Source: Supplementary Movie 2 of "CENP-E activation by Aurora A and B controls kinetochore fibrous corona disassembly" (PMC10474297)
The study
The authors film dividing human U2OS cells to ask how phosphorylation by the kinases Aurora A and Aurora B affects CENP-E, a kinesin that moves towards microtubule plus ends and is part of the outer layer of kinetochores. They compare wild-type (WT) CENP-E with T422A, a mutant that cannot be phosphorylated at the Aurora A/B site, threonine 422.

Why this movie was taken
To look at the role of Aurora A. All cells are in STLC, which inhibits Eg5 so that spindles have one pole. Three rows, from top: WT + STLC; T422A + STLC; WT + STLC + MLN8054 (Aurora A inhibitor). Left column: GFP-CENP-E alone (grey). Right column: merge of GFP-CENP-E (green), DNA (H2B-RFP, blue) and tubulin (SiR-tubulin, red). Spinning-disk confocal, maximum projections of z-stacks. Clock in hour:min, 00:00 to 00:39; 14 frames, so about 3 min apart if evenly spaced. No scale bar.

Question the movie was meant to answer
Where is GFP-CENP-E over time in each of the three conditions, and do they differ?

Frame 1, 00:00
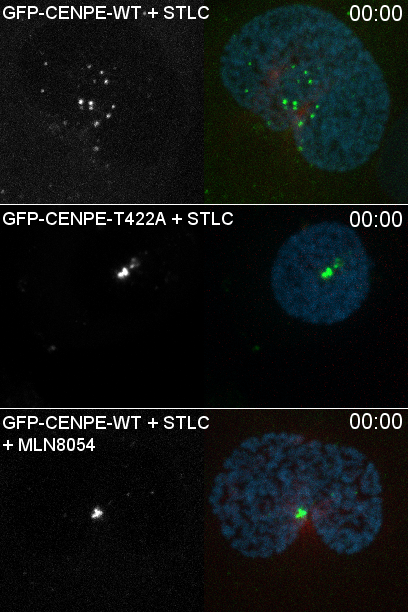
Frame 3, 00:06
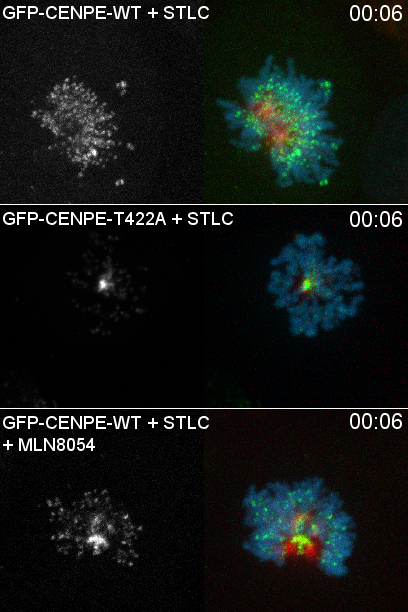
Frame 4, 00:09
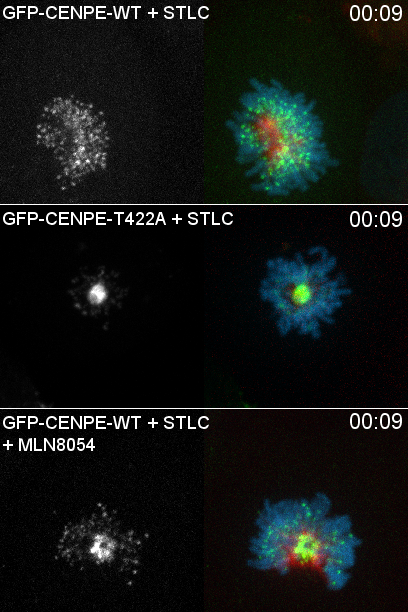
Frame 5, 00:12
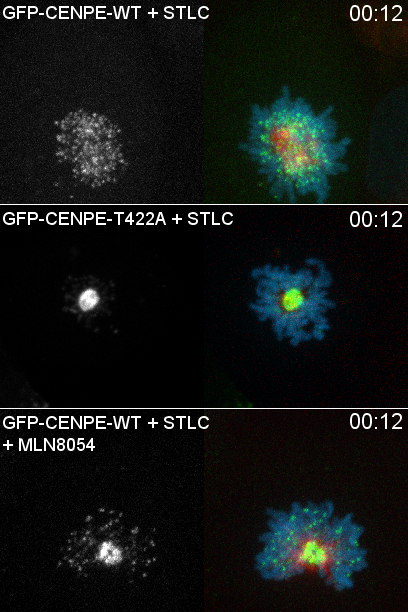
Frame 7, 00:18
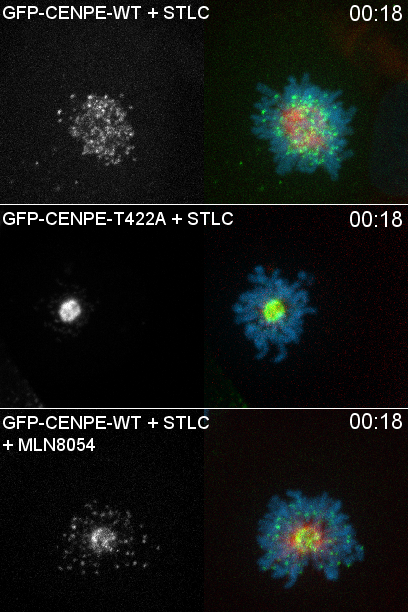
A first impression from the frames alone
CENP-E differs between conditions before nuclear envelope breakdown. Seen: at 00:00 T422A and the MLN8054 cell each hold compact CENP-E clusters near microtubule foci or a nuclear indentation, while the WT cell has about a dozen scattered foci around two separate asters. H2B still fills intact nuclear outlines. The background describes CENP-E as a kinetochore motor in mitosis, so a phosphorylation-dependent pool at centrosomes in prophase is not explained by kinetochore stripping. Inference: T422 phosphorylation may already disperse CENP-E from minus ends in prophase, or dynein may deliver it there without kinetochores.

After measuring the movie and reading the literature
Mutant CENP-E gathers near centrosomes before kinetochores load
In 4 of 4 filmed cells, CENP-E that cannot be phosphorylated at T422 already sits in tight clumps near the microtubule centre minutes before it appears on kinetochores, while in 2 of 2 normal cells it is spread over many dots; why is untested.

Tests the mechanism needs come first: a centrosome marker in depth, G2 history, acute Aurora A or dynein inhibition, expression matching and many staged cells. None can be run on these files, so cause and carrier stay open.

The observation is real. Before CENP-E appears on kinetochores, T422A is compact beside a microtubule aster in 4 of 4 cells (main, Movies 1, 5, 8), as is wild-type protein in the single MLN8054 cell; wild type is loose in 2 of 2. At the last frame before kinetochore dots, the best small disc holds 0.87, 0.71 and 0.78 of T422A signal (Movie 8 is too faint to score) and 0.89 with MLN8054, against 0.20 and 0.28 for wild type. Main T422A is compact two frames ahead. By frame 2 the MLN8054 cell has already loaded kinetochores, so only its frame 1 counts.

Several measurements pull the other way. Wild-type dots are themselves pericentrosomal (21.3 pixels against 44.5 expected), and the MLN8054 cell does worse on that weighted measure (26.7 against 53.4). One aster dominates in Movies 1 and 5. Most important, T422A remains more concentrated than wild type in nocodazole (0.76 against 0.34), as bodies lying off the chromosomes. Clumping may thus be aggregation; only placement at asters plausibly needs microtubules. In the one Spindly-depleted T422A cell, foci remain near both asters, so Spindly was not needed for proximity there; dynein itself is untested.

The paper prints these clusters at 00:00 in Figs 1a, 1d and 3a without comment. Its text says accumulation began immediately after breakdown and credits kinetochore-bound dynein. Stripping is directly filmed and stands; the early frames suggest poles are partly seeded beforehand.

The nearest opened paper, Owa and Dynlacht, found endogenous CENP-E around centrosomes in late S/G2 and dispersed by prophase. What is left as new is that the unphosphorylatable mutant stays compact at that stage. My best reading, about 45%, is that an inactive motor fails to leave minus ends; aggregation or expression is about 30%. Aurora A as the kinase rests on one MLN8054 cell, plus one Aurora B-inhibited cell without a large early cluster (Supplementary Fig. 1e).

Verdict: observation confirmed in few cells; phosphorylation-dependent dispersal plausible; dynein delivery untested; a new case of a known centrosomal pool.

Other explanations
1. Aggregation or per-cell expression (about 30%): For: compact T422A bodies and a WT rod off chromosomes in nocodazole, with T422A still more concentrated there. Against: bulk levels look similar on the blot; with microtubules the bodies lie 3-6 px from an aster in 4/4 and the main-movie cluster turns into the pole pool. It could also be true together with the best explanation.
2. Stage or centrosome geometry, chance among representative cells (about 20%): For: N is 4, 2 and 1, and WT is loosely pericentrosomal too; dispersal is time-dependent in print. Against: WT stays loose at the last frame before kinetochore dots (0.20, 0.28); T422A is compact in cells with two separated asters (Movies 1, 5, 8).
3. Display scaling alone (about 5%): rows are scaled differently, but spread is measured within rows and repeats.
4. Stripping from this mitosis' kinetochores: very unlikely for the frames used, as no kinetochore dots are visible; loading below detection cannot be fully excluded, most of all in the three T422A cells and the MLN cell one frame from loading. Main T422A frame 1 is two frames away.

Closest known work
Nearest: PMC7979751 (Owa and Dynlacht 2021; opened, passages read): endogenous CENP-E enriched around centrosomes in late S/G2 with PCM1, dispersed by prophase. Same: a non-kinetochore centrosomal pool before breakdown. Left as new: failure of that looseness in T422A (4/4 cells) and possibly with Aurora A blocked (1 cell).
PMC10474297 (source; opened): same cells; interprets post-breakdown accumulation only.
PMC12540731 (opened, passages): T422A line, polar chromosomes and centrioles; no prophase position in the passages found.
PMC10711656 (opened, passages): T422, autoinhibition, shedding; no prophase pool found.
PMC11693568 (opened, passages): CENP-E loss or inhibition and centrosomes in mitosis; no T422 in the passages found.
PMC7617963: not opened, abstract opening only; corona recruitment at mitotic onset.

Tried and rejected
First concentration measure was contaminated by burned-in text, as was part of; replaced by a check. Brightness between rows: rejected, different scaling. Automatic aster finding failed in Movie 1 WT frame 1 (fibrous tubulin, a check: 49.2 px, p=0.06), not used. Disc fraction misstates cells with two poles (Movie 8; Movie 5 siSpindly 0.36), so the lower siSpindly value is not taken as dispersal. Movie 8 WT+Cmpd-A row starts after breakdown; its siSpindly row has almost no GFP at frame 1. My earlier wording that T422A is compact at both asters in Movies 1 and 5 is withdrawn: one aster dominates. My earlier claim that nocodazole supports microtubule gathering is weakened by the unchanged disc fraction.

